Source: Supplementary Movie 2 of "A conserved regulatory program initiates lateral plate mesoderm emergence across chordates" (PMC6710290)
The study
The authors ask how the LPM, the mesoderm that gives rise to heart, blood, vessels, kidney and limb connective tissue, first arises in the embryo. They use transgenic reporters built on the 6.35 kb regulatory region of the zebrafish gene draculin (drl), which earlier work had shown to label LPM.

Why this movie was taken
To follow the reporter over the whole embryo. A live drl:EGFP zebrafish embryo, with no treatment described, was filmed by lightsheet microscopy (SPIM; 402-plane stacks, stated interval 2 min). The roughly spherical embryo is unrolled into one flat Mercator map, so shapes and distances are distorted, most strongly near the top and bottom edges. Single panel; grey/white is EGFP, with no second marker. From somitogenesis onwards anterior is left and posterior right. Printed labels give the phase (top left) and age (bottom right), 6 to 16 hpf; the description says 50% epiboly to 10 somites. No scale is given.

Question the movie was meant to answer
Where in the embryo is drl:EGFP signal found, and how do its position, shape and brightness change over time?

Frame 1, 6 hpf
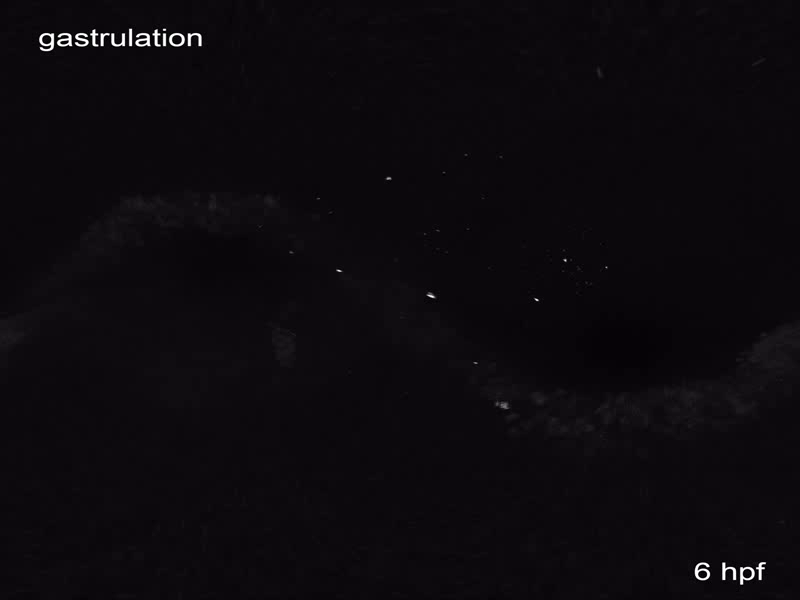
The zebrafish gastrula is a cap of blastoderm cells spreading over a large yolk cell. At its margin, Nodal signalling induces mesendoderm, whose cells move inward beneath the prospective ectoderm; BMP, strongest ventrally, helps assign dorsoventral fates. From other work, LPM comes mainly from ventral and lateral mesoderm, which converges toward the future body axis and forms bilateral stripes. Here EGFP reports cells in which the drl regulatory region is or recently was active; because the protein must mature and then persists, it lags transcription and outlasts it. The movie asks when and where this activity begins and whether it settles into the LPM.

At 6 hpf, around shield stage, the embryo has just begun to show reporter activity. The signal is barely above background and runs as a narrow band across the map: probably the ring-shaped margin, drawn as a wave because the embryo is tilted in the projection. Granular, cell-like patches within it suggest that individual marginal cells differ in EGFP level. Some stretches are much fainter, possibly including the dorsal side, but no landmark here fixes dorsal. Marginal position fits mesendoderm; this frame alone cannot separate future LPM from endoderm or other mesoderm. The isolated sharp specks away from the band are not clearly reporter-expressing cells.

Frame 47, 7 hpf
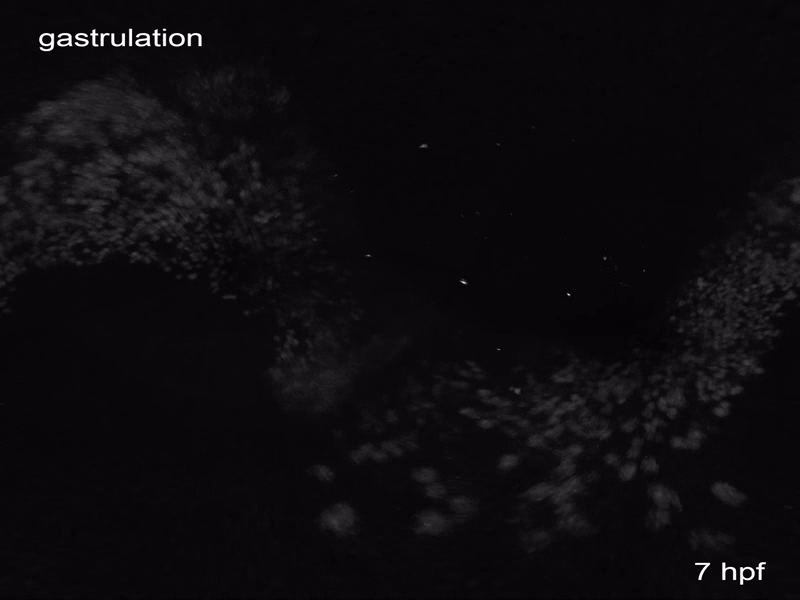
The gastrula is accumulating EGFP in its marginal cells as they undergo gastrulation movements. The faint ring has brightened steadily and resolved into individual cells in a zone several times wider. Continued drl activity and EGFP maturation probably explain the brightening; movement away from the margin and new cells switching on could both widen the zone.

Cells behave differently around the ring. One sector stays dense as it broadens, whereas in the opposite sector cells progressively separate and scatter to one side, the farthest looking large partly through map stretching. In other zebrafish work, internalised endoderm disperses in a random walk while lateral mesoderm remains more cohesive, so the scattered cells may include endoderm; EGFP alone cannot identify them. If so, their side points toward the animal pole.

Between these sectors the signal remains weak, with a small, diffuse patch drawing together and shifting toward the dense sector. This could be dorsal, but no landmark confirms it. A restricted LPM stripe is not yet apparent.

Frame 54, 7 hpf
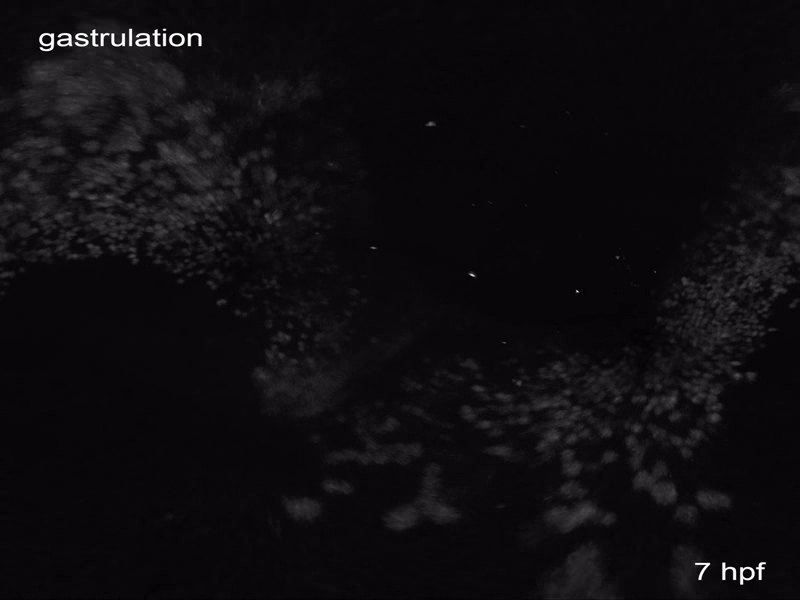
The gastrula's marginal ring is spreading in two opposite directions, which fits epiboly carrying blastoderm over the yolk while internalised cells move animalward. Labelled cells on the facing flanks edge into the unlabelled area they surround, so that area is probably the uncovered vegetal yolk. The dense sector's outer front climbs steadily while its opposite edge barely moves, so the sector widens; its cells look swollen and smeared mainly because they approach the map's stretched pole.

On the other side, the scattered cells keep moving away from the ring. The farthest rearrange between moments and leave gaps, as expected of loosely attached, individually migrating cells, supporting the endoderm guess without proving it.

Between the sectors, the faint patch edges away from the presumed vegetal side and trails a diffuse streak back toward it. This could be axial mesendoderm moving animalward, making dorsal identity more plausible but unconfirmed. EGFP brightness changes little overall, so this interval mostly shows movement.

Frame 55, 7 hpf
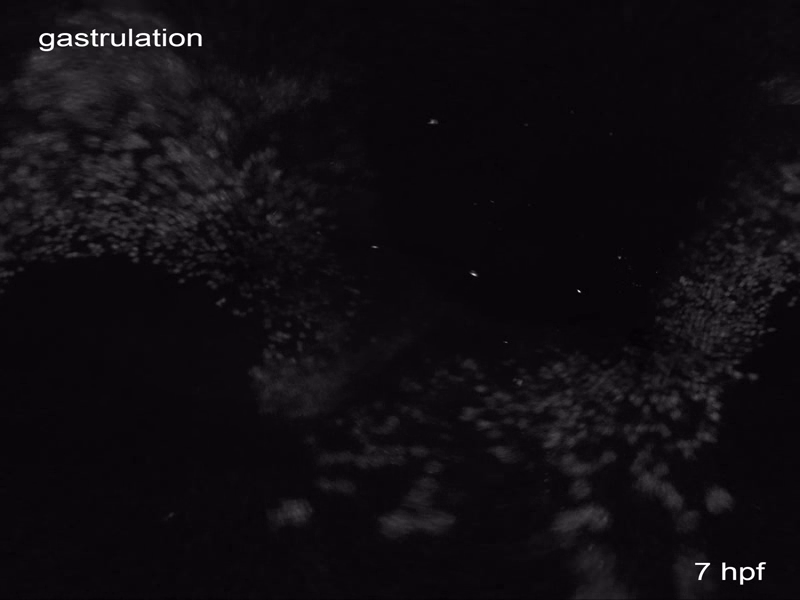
The gastrula continues the same movements with no new expression domain and no restricted LPM stripe; only about two minutes have passed, too short for EGFP made from new transcription to change a cell's brightness noticeably. In the dense sector, labelled cells hold their arrangement along the inner edge, while the outermost part is slightly more diffuse, which fits continued spreading but could partly be map stretching. The most distant scattered cells shift only slightly and largely keep their arrangement, so nothing here adds to the case for endoderm.

EGFP level is unchanged within a few percent in the dense sector, in the scattered cells and around the faint patch, with at most a slight upward creep. The faint patch and its streak keep their shape and place, so the idea of axial mesendoderm moving animalward is neither strengthened nor weakened, and dorsal remains unconfirmed. The broad marginal pattern persists, with cells still differing in reporter level.

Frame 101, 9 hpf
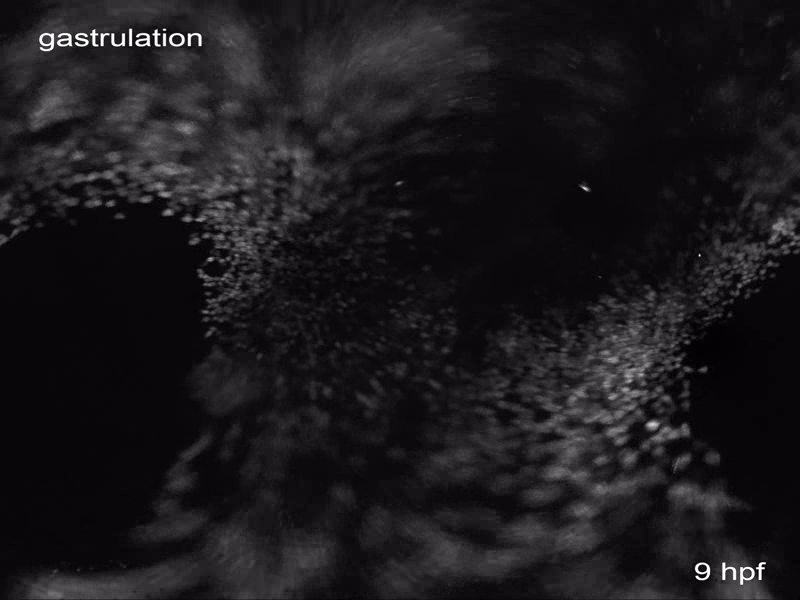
The gastrula is advancing through epiboly while its mesendodermal cells keep accumulating EGFP. On the yolk side, small labelled cells spread into the unlabelled area, which shrinks from about a third to a little over a fifth of the embryo's surface, as yolk being covered should. The opposite unlabelled area keeps its size, roughly a quarter of the surface, and is now almost encircled by a crisp labelled edge. It is therefore probably the animal region, and its edge the front of internalised cells. Some of the loose cells may be endoderm; in the companion movie with a sox17 endoderm marker, many cells at this stage carry both reporters.

EGFP rises unevenly. The strongest late increase is in one flank, where cells become more crowded and some near its animal edge stand out. Continued drl activity and packing could both contribute; the difference may mark emerging lateral mesoderm, though a distinct LPM stripe is still absent.

The faint patch rounds into a compact cluster and moves with its neighbours to the animal-side edge, ahead of a sparsely labelled sector that reaches back toward the yolk. A cohesive group leading animalward in this way supports axial mesendoderm, probably the prechordal plate, and so a dorsal position, although no second marker confirms it.

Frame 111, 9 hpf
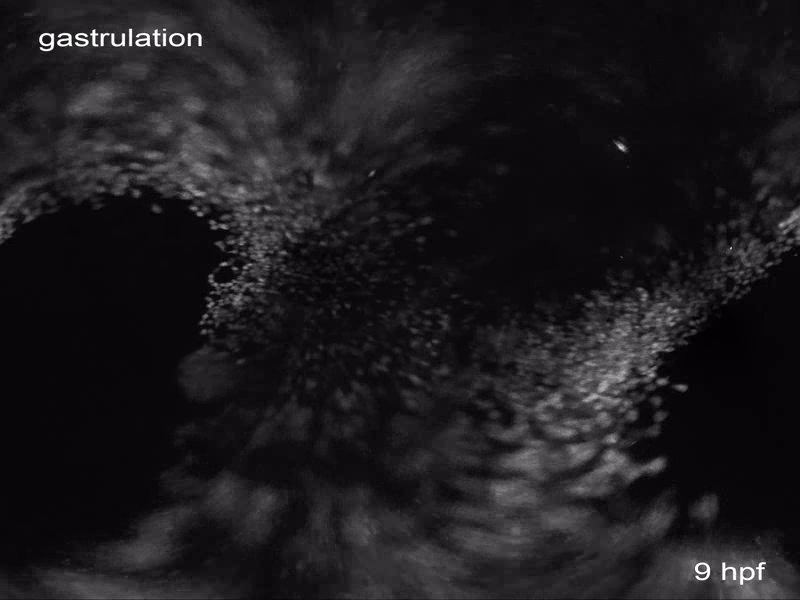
The gastrula is rearranging cells it has already labelled rather than opening a new drl domain. In the brightest flank, the crowded part draws into a more oblique, compact band. The embryo as a whole turns by only two or three degrees, so packing and convergence explain this better than tilting. EGFP creeps up in the brightest cells by some 15%, modest enough for crowding or continued accumulation; the apparent enlargement of cells farther along this flank is mostly map stretching.

The encircled, crisp-edged area keeps its size, or grows very slightly. An animal region bordered by internalised cells can behave like this, because labelled cells are now being drawn sideways more than animalward. The opposite, yolk-side area does not visibly shrink in these twenty minutes, so epiboly progress cannot be read here.

The faint cluster barely moves along the animal-side edge but stands out more as labelled cells on one side disperse. It still leads its sparsely labelled sector, as prechordal mesendoderm would. A distinct LPM stripe is still missing.

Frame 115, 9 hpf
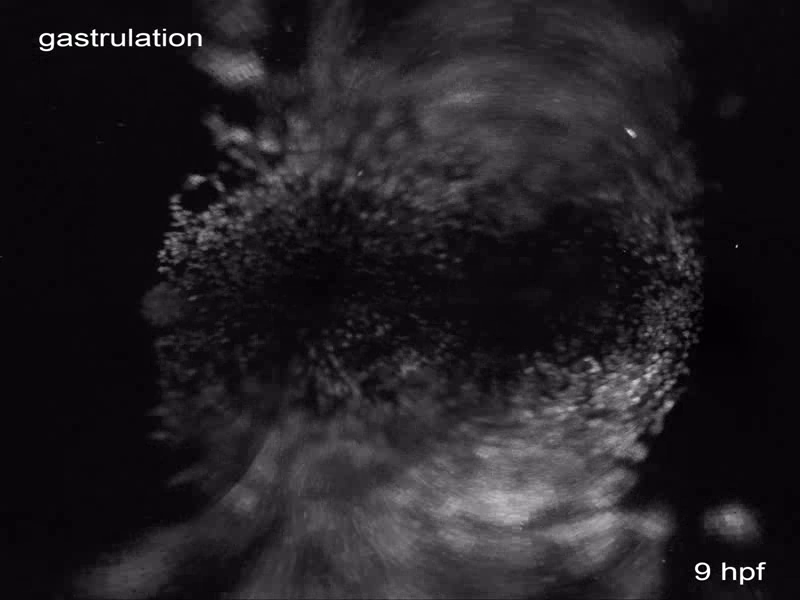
The whole gastrula rolls within its mount during this interval, rather than its cells migrating separately. The labelled field turns by roughly 40 to 45 degrees in about eight minutes as one rigid body, after hardly turning in the preceding frames, while a stray speck outside the tissue stays almost where it was. The faint cluster keeps its place among its neighbours, which cell-by-cell movement would not produce. Companion embryos of the study also turn at about this age, so the late gastrula's changing shape and balance probably cause the roll, although the movie does not show the cause.

The turn clarifies the layout. The cluster sits at the animal-side end of a sparsely labelled sector that runs back toward the yolk side, with dense labelled flanks on either side and a labelled rim joining them at the far end. That fits prechordal mesendoderm leading the dorsal midline between two lateral mesoderm flanks. The dark area outside the field includes the animal region; the darker interior near the far rim is the former yolk side, probably partly covered by unlabelled cells.

The flanks brighten as they turn to a new angle and approach the map's stretched pole, so new drl activity cannot be inferred, and no LPM stripe is resolved.

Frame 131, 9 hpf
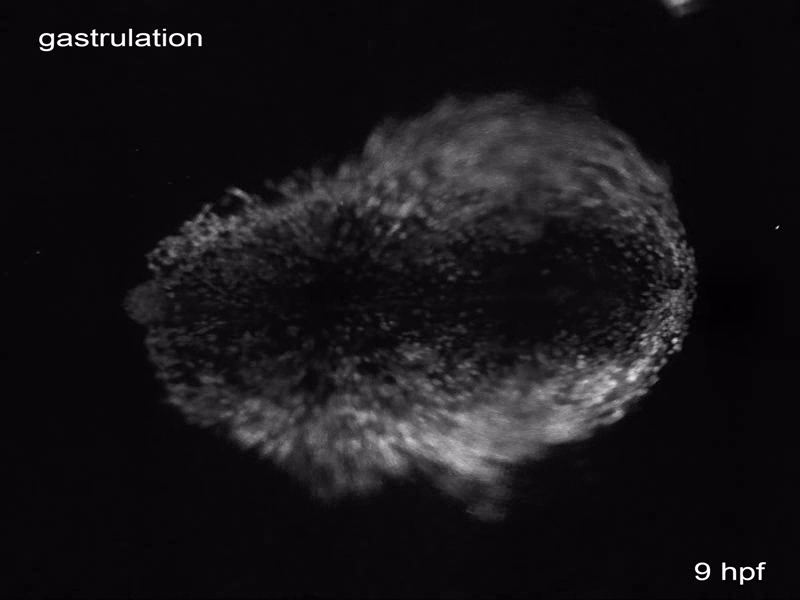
The late gastrula is gathering its labelled cells toward the middle of the map from two opposite sides, probably by convergence, which narrows and lengthens the body in zebrafish. Both flanks withdraw from the map's opposite poles and move toward each other, whereas a rigid roll would carry them the same way; the roll itself has stopped. Shrinking map stretch exaggerates the motion and sharpens the cells. Outlying labelled cells trail behind one flank.

The result is a nearly continuous rim around a sparsely labelled interior, possibly an early outline of the LPM, though not yet bilateral stripes. The flanks look brighter and more crowded as they narrow, so packing could explain this without new drl activity.

The faint cluster edges outward and now protrudes beyond the rim, as prechordal mesendoderm moving ahead of the rest would, while the flanks retreat from the dark area outside. That area is therefore probably animal and ventral surface whose cells lack the reporter. The sparse interior is better explained as dorsal tissue, together with the last of the yolk side being covered.

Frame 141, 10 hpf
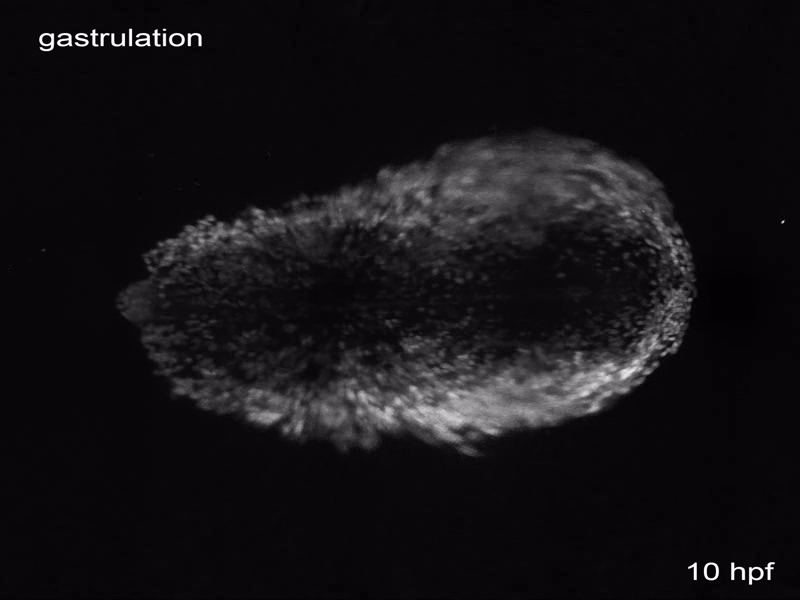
The gastrula continues to converge its labelled mesendoderm toward the future body axis as it nears the tailbud stage. Both flanks draw in steadily from opposite sides, and cells trailing behind one of them close up with it. Their outer borders travel much farther than the inner cells, so each labelled zone narrows into a denser band; the field loses about a quarter of its mapped width, which the map exaggerates near its poles. Length grows by only about 1%, so convergence is clearer here than extension. EGFP shows no clear rise beyond packing, and the flanks remain unequal.

The bands increasingly resemble two LPM primordia joined at both ends, although scattered interior cells may include endoderm. If the stated somitogenesis orientation already applies, the faint cluster lies at the head end and the closed rim at the tail end, with dorsal axial and paraxial territory between the bands. That agrees with prechordal mesendoderm at the front. The cluster's slight outward advance fits this too, but cannot identify it.

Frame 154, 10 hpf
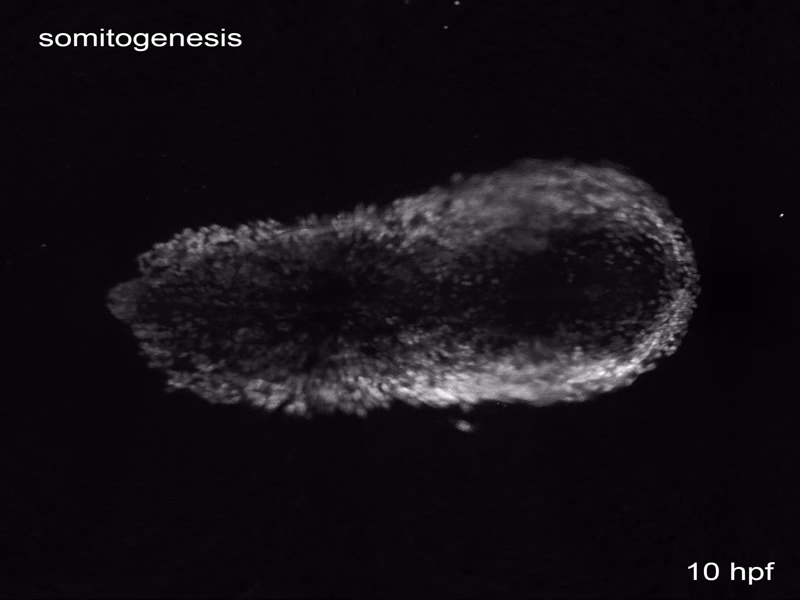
The embryo crosses from gastrulation into somitogenesis while convergence continues without a visible pause. The outer borders of both flanks move steadily toward the midline, narrowing the labelled field by roughly a fifth, while its head and tail ends each advance slightly, so modest extension now accompanies convergence. The inner borders move less, and each flank becomes a slimmer, denser band. EGFP shows no clear gain, so the LPM is probably being shaped here by cell movement more than by new drl activity.

The stated orientation now applies, so the faint cluster is at the head end, which strongly supports prechordal mesendoderm, although EGFP cannot prove it. The posterior rim still joins the two bands around the tail. The darker midline fits axial and paraxial tissue, with sparse cells there possibly endoderm.

A small labelled clump separates from the brighter flank and trails outside it, moving inward more slowly than the band. The flanks' unequal brightness may be optical.

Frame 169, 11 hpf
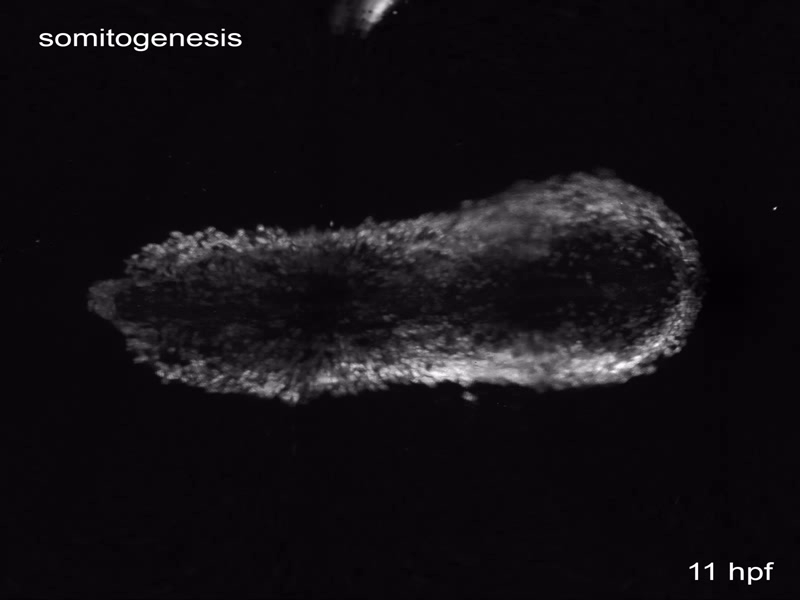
The early-somite embryo keeps drawing its lateral drl:EGFP cells toward the midline while the labelled field lengthens, so convergence and extension now run together. The outer borders move in steadily on both sides, most clearly along the posterior flanks. Length is gained mainly at the head end; the tail rim barely advances and still joins the two LPM bands. Neither band clearly brightens, again favouring cell rearrangement over new drl activity.

The faint head cluster moves forward faster than the flanks beside it and now protrudes more sharply. In other zebrafish work, anterior prechordal plate cells form the polster, the future hatching gland, so that is a reasonable guess for its fate.

The clump I described as lagging now moves inward faster than its band and nearly touches it, so it was probably a set of stragglers rejoining the LPM.

A bright smear appears abruptly at the map's stretched pole, too fast for EGFP accumulation, so it is probably not a newly activated drl domain.

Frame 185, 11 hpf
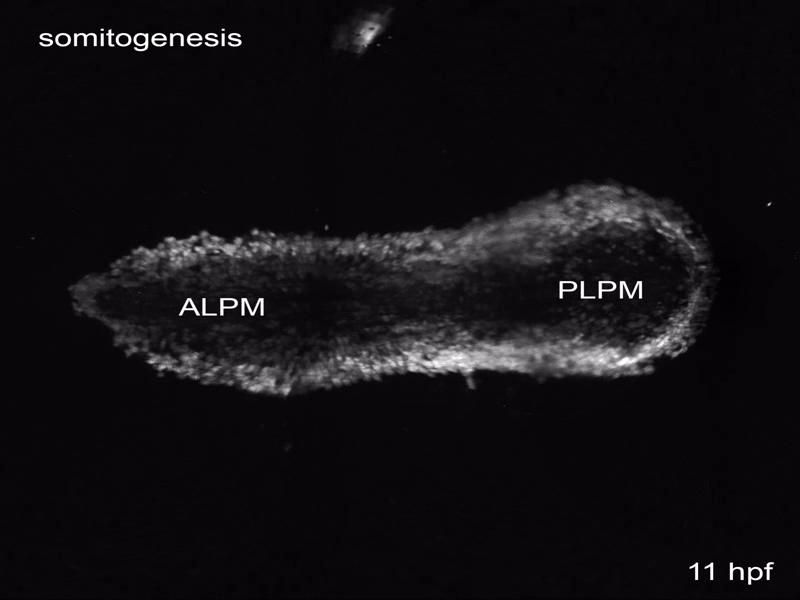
The early-somite embryo keeps converging and extending its LPM, and now lengthens at both ends. The head end advances more, but the tail rim, which barely moved before, also pushes back. This divergence cannot be drift alone, so extension is real. Both outer borders move steadily inward, leaving a waist between the broader head and tail portions.

The movie's labels now name these regions anterior and posterior LPM (ALPM, PLPM). From other work, ALPM contributes to heart, head vessels and early myeloid cells, PLPM to blood, trunk vessels and kidney. EGFP spans both and the waist without a gap, so it does not itself distinguish these fates, and shows no clear gain.

The head cluster becomes less distinct as the ALPM bands taper toward it, but this does not show that its cells have become LPM. The straggling clump stretches into a short tether touching its band, supporting the rejoining interpretation. The polar smear persists and drifts inward, so it was not a momentary artefact, though its identity remains unknown.

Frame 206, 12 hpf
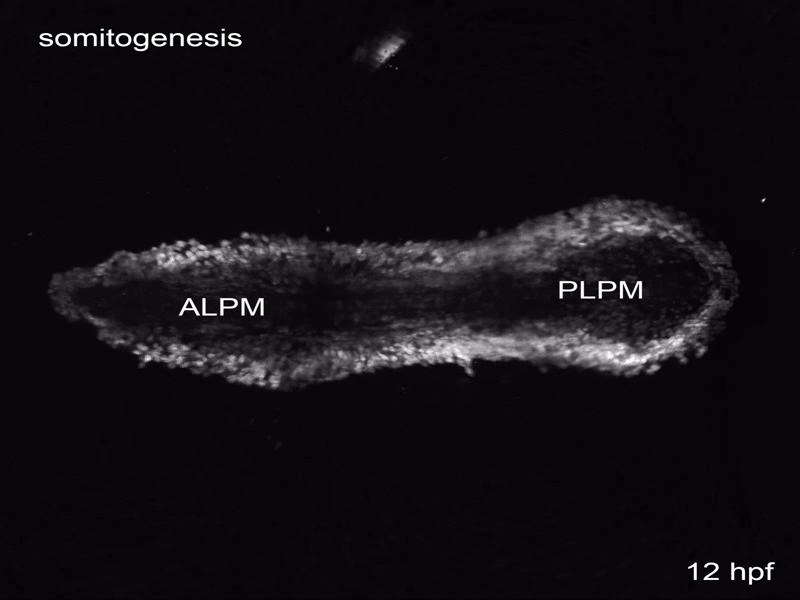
The early-somite embryo keeps elongating as its LPM bands converge, at a steady pace. The labelled field lengthens by several percent, with head and tail ends moving apart by similar amounts, so the tail now contributes about as much as the head. The PLPM narrows most clearly: its broader flank shifts inward and condenses as the diffuse signal along its inner side draws back, making the two flanks more alike. The tail loop becomes more tapered. Crowding of cells into a tighter band would produce this without new drl activity, and EGFP shows no overall gain.

Inside the PLPM loop, the scattered cells become harder to see. They could be joining the bands, sinking deeper or losing EGFP by dilution; without tracking, endoderm remains only a guess.

The head cluster advances as a blunter, dim cap, consistent with polster but unproven. The tether moves inward with its band yet still projects, so attachment is supported but full rejoining is not.

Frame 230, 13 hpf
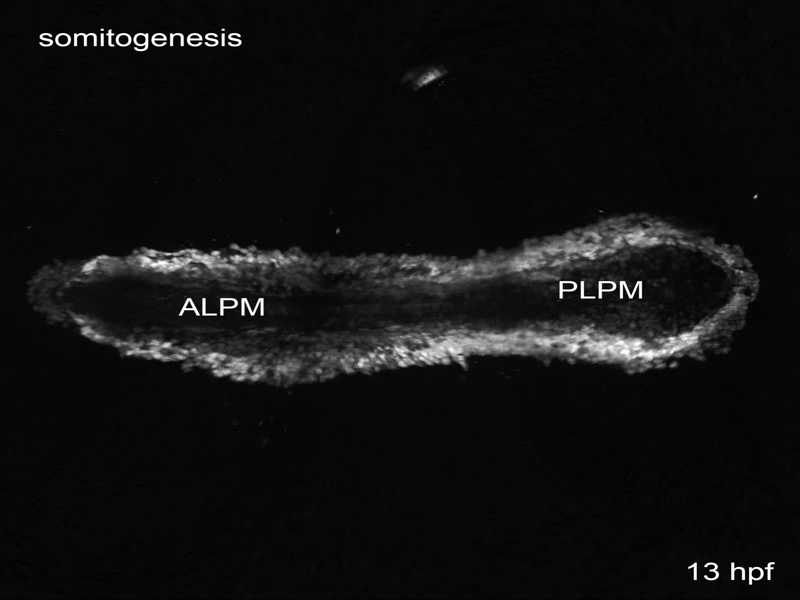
The embryo continues to converge and extend its LPM, with the labelled field lengthening by about 6%, shared nearly equally between head and tail. Narrowing is lopsided: one flank shifts steadily inward while the other hardly moves. A slight roll of the embryo about its long axis could add to convergence on one side and offset it on the other; the polar smear drifts the same way as the moving flank, but its origin is unknown, so this is weak support.

The mobile PLPM flank tightens, with a sharper inner edge, stronger EGFP medially and dimmer cells laterally. In other work, PLPM becomes divided mediolaterally into blood-vessel, kidney and mesothelial territories; this gradient could be an early sign, or simply denser packing.

The two ALPM bands each gain a small bright focus near their front ends, clearly ahead of the broader bright stretch of the ALPM. The foci brighten on both sides, by half to nearly double, and lie at matching levels along the axis, so they suggest local drl activity rather than forward movement or one-sided optics alone. The head cap stays dim ahead of them, remaining distinct from the LPM. The tether shortens against its band, strengthening the rejoining interpretation.

